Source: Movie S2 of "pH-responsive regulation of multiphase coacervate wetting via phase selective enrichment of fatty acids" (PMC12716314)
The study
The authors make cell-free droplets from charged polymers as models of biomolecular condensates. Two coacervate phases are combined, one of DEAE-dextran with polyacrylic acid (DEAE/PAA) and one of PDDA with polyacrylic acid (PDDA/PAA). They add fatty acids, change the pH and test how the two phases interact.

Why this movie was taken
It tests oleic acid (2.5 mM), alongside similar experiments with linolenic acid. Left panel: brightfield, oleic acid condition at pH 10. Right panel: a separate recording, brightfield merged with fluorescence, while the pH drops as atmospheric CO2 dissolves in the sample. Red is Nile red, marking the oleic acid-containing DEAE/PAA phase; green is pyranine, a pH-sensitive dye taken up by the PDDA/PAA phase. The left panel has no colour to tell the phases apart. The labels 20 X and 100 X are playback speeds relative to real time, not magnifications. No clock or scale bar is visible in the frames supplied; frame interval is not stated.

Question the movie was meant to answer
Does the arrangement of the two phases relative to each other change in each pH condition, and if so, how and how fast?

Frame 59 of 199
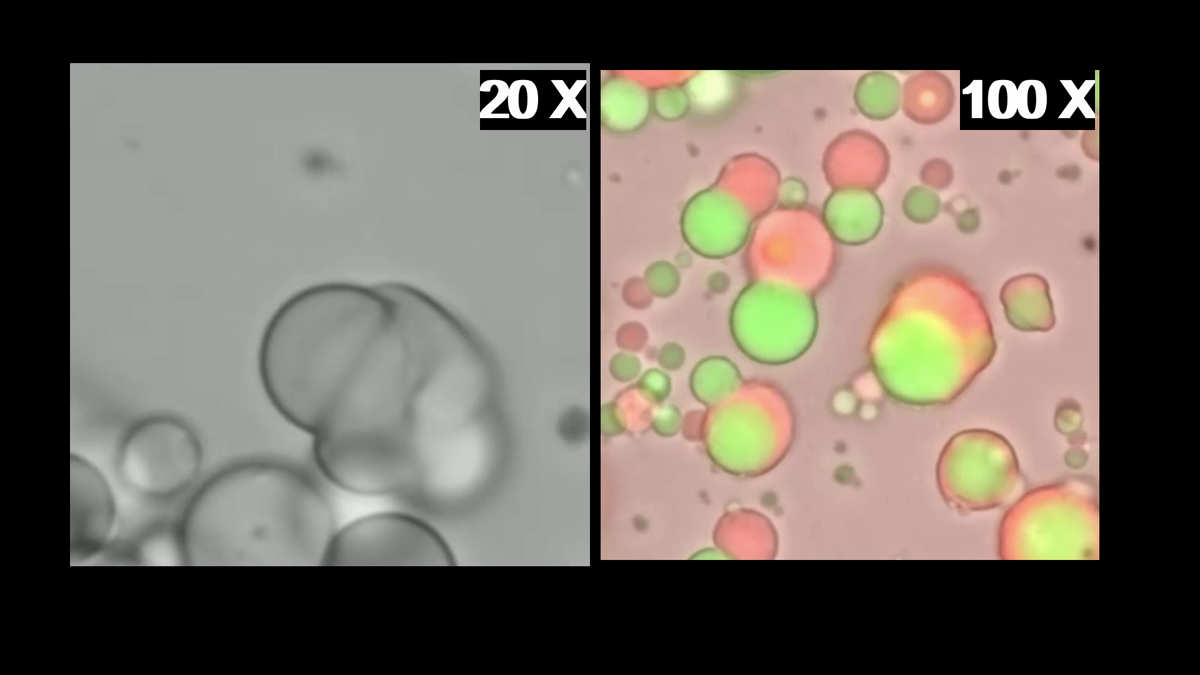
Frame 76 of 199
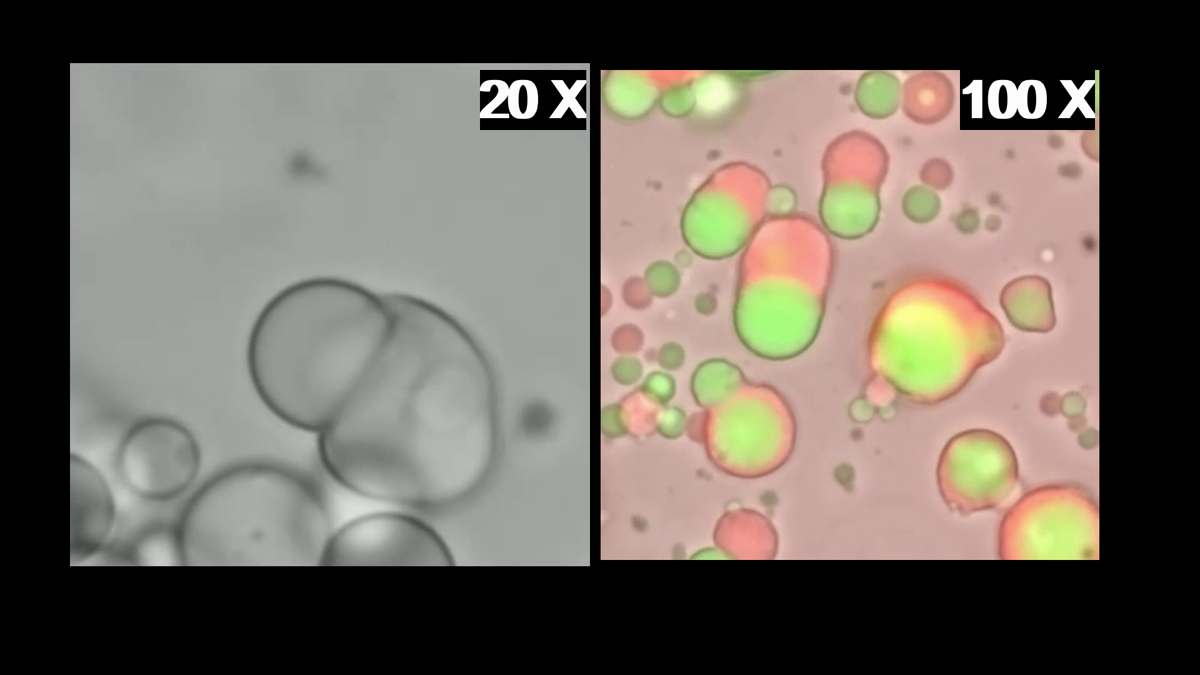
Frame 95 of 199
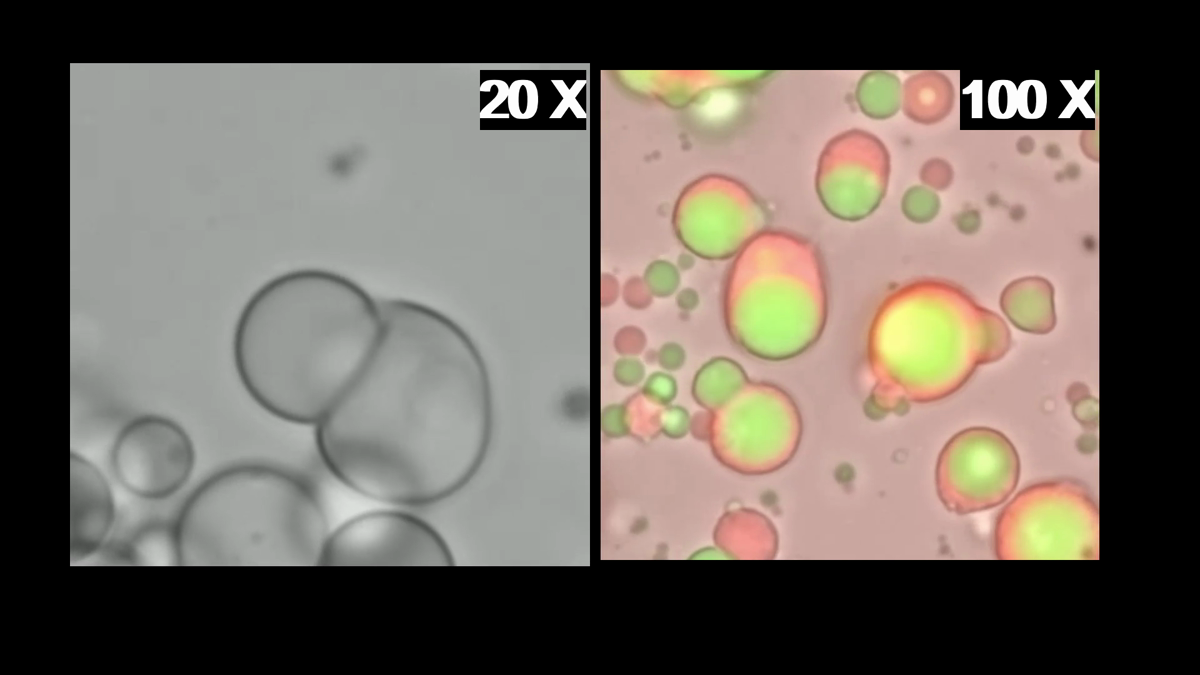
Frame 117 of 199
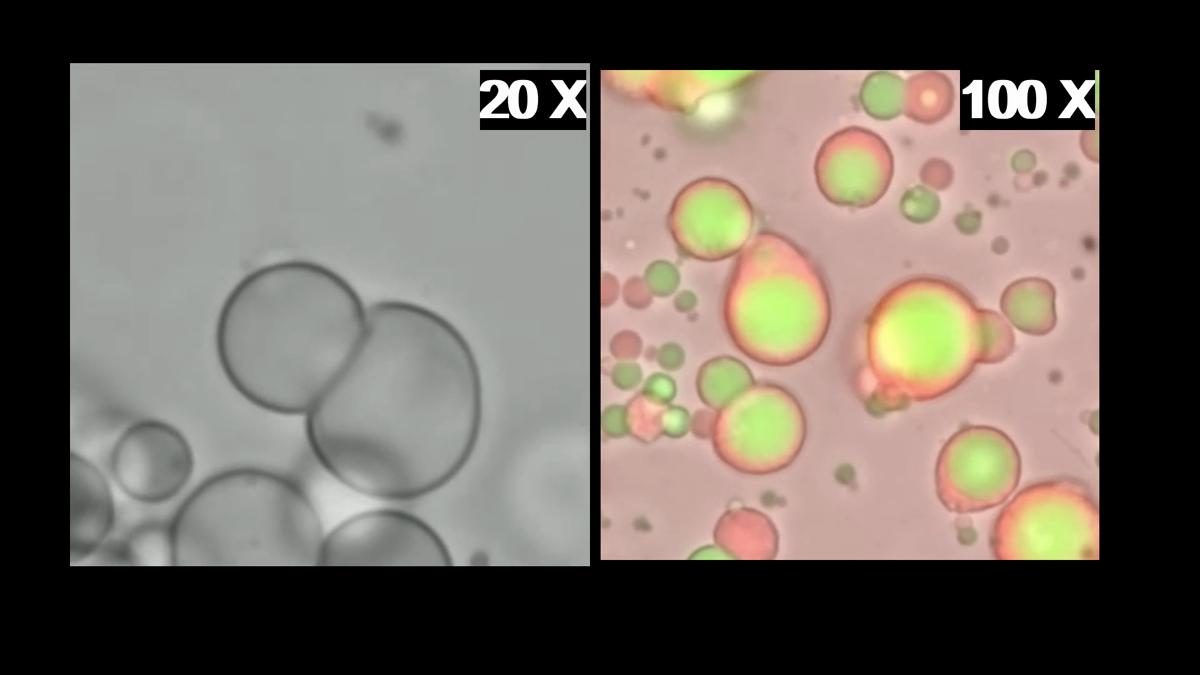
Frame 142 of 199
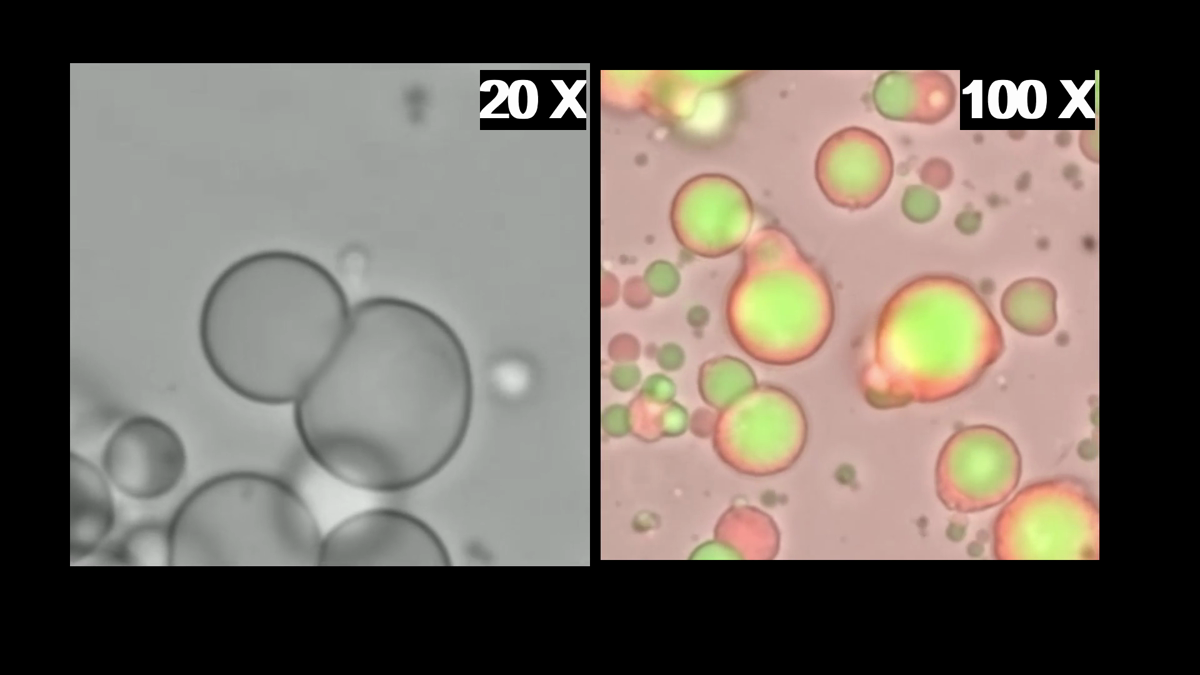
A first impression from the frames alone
One composite drop holds an engulfed PDDA/PAA core beside a PDDA/PAA drop that stays unengulfed for about 70 frames. By about frame 74 this DEAE/PAA partner has wrapped its large PDDA/PAA neighbour. A second PDDA/PAA drop touching the same composite keeps a narrow contact until at least frame 142, and by frame 147 it has merged. Both contacts lie within about one drop diameter, so they should share pH and oleic acid history. A pH gradient or different tensions therefore explain this delay poorly. A solution film, a surfactant-laden skin or a height offset at that contact fits better (inference). The composite works as an internal control for the staggered response.

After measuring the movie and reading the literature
The waiting drop was being coated before merging
A small droplet that seemed to sit uncoated beside a two-layer droplet slowly gained a rim of the outer liquid, and only the final joining of the two inner droplets came late.

The first reader saw one red-coated droplet holding a large green core while a second green drop on its flank stayed 'unengulfed' until about frame 142, and proposed a blocking film, skin or height offset at that contact.

Two limits come first. There is no z-stack, so a closed coat cannot be proved. And the only comparable pair in another movie, two cores on one red drop in S3, merged at about frames 147-150 while the smaller core still lacked a red rim on its far side. What follows is therefore about one drop, not a rule.

The late merger is real. The small lobe stays distinct to frame 144 and is gone by 147. The core's radius jumps from 26.6 to 31.6 px, adding a volume equal to a sphere of about 23 px, against a brightfield radius of 25-26 px.

The small drop was not waiting bare. At its rim, on the side away from the composite, red minus green rises from about -6 to +32 between frames 76 and 140, while free green drops in the field do not rise. Two drops that are plainly engulfed show the same kind of rise. Reddening begins beside the contact and reaches the far side at about frames 100-115. A bright front leaves the contact near frame 60, crosses the centre near 80 and nears the far edge by about 105, read by eye. Haze outside the drop also rises, by less than half as much. The simplest reading is that the outer phase wetted the small drop too, starting before the large core was fully enclosed. That contradicts a solution film or height offset holding off wetting until frame 142.

What is late is the last step, about 34 frames, or two minutes on a time scale inferred from Fig. S21b. A dark boundary between the cores fits a thin layer that must break, but its composition, and whether the shell is shared, are untested. A fatty acid membrane, seen by the authors at higher concentrations, is less likely because free drops gain no rim.

A flank drop on the large right composite may be a second case, but its rim is no redder than its surroundings.

The paper shows this drop at 4 and 10 min, and unmerged cores in one outer phase in S20, without separating coating from merger. Staged wetting and slowed coalescence are known in other coacervates. The finding is ordinary, with the first reader's block placed at the wrong step. Confocal stacks with waiting times at fixed pH would test it.

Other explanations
1. Film of outside solution or surfactant skin blocks wetting until about frame 144 (first reader). For: a dark boundary at 104-144. Against: broad contact at 60-76 and a red front across the drop by about 105. As stated, 0.07. A skin that slows only the last merger is not excluded.

2. Fatty acid/PDDA membrane on the small drop. For: Fig. 2b shows a red-rimmed pair that does not fuse, and S16 an oleic acid layer that prevents fusion. Against: those are at 5 mM linolenic and 3.5-5 mM oleic acid, here 2.5 mM; the free drops gain no rim; the rim grows from the contact. 0.08.

3. Height offset, no contact until about 144. For: some overlap in projection, no z-stack. Against: joined outline at 60-76. 0.05.

4. Red haze only. For: outside signal rises by about 16. Against: rim rises by about 40, with an angular front; free drops show no rise. 0.07.

5. Red supplied by another neighbour (small red drop at lower left, or the upper chain). For: the rim reddens early at 100-150 degrees, towards that drop and the composite. Not excluded as contributor, 0.15 (overlaps the best explanation).

6. Local pH gradient or different tensions. Not tested. Wetting on the small drop starts at about 58-60, so little delay in wetting is left to explain; size, geometry or shell supply could set the order.

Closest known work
Nearest: PMC12716314 (the source; opened in part): same droplets in S21b, unmerged cores in one outer phase in S20. Left as new: only the time order of rim and merger in one drop.
PMC12232295 (opened, selected passages): interfacial proteins turn engulfed coacervates partly wetted and retard coalescence; different system and driver.
PMC11063173 (opened, selected passages): DNA coacervates go through contact, engulfment, wetting layer and then mixing, over days; same staged order, different endpoint.
PMC6189964 and PMC11140758 (search abstracts only): dewetting time of double-emulsion drops; coalescence times of bubbles and oil drops.

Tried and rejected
The earlier claim that S3 repeats the sequence was dropped after measuring it. The flank drop was demoted to weak support. A free circle fit drifted off the small drop (residual up to 5 px) and was replaced by a fit tied to hand-marked centres. An automatic half-time for the front gave about frame 60 at all positions and failed. Dark frames 57-58 were skipped in the rim measure. The free-drop radius fit jumps at some frames, giving dips, not rises. The red crescent at 145/146 is read as lag between channels. Two further searches gave no closer match.

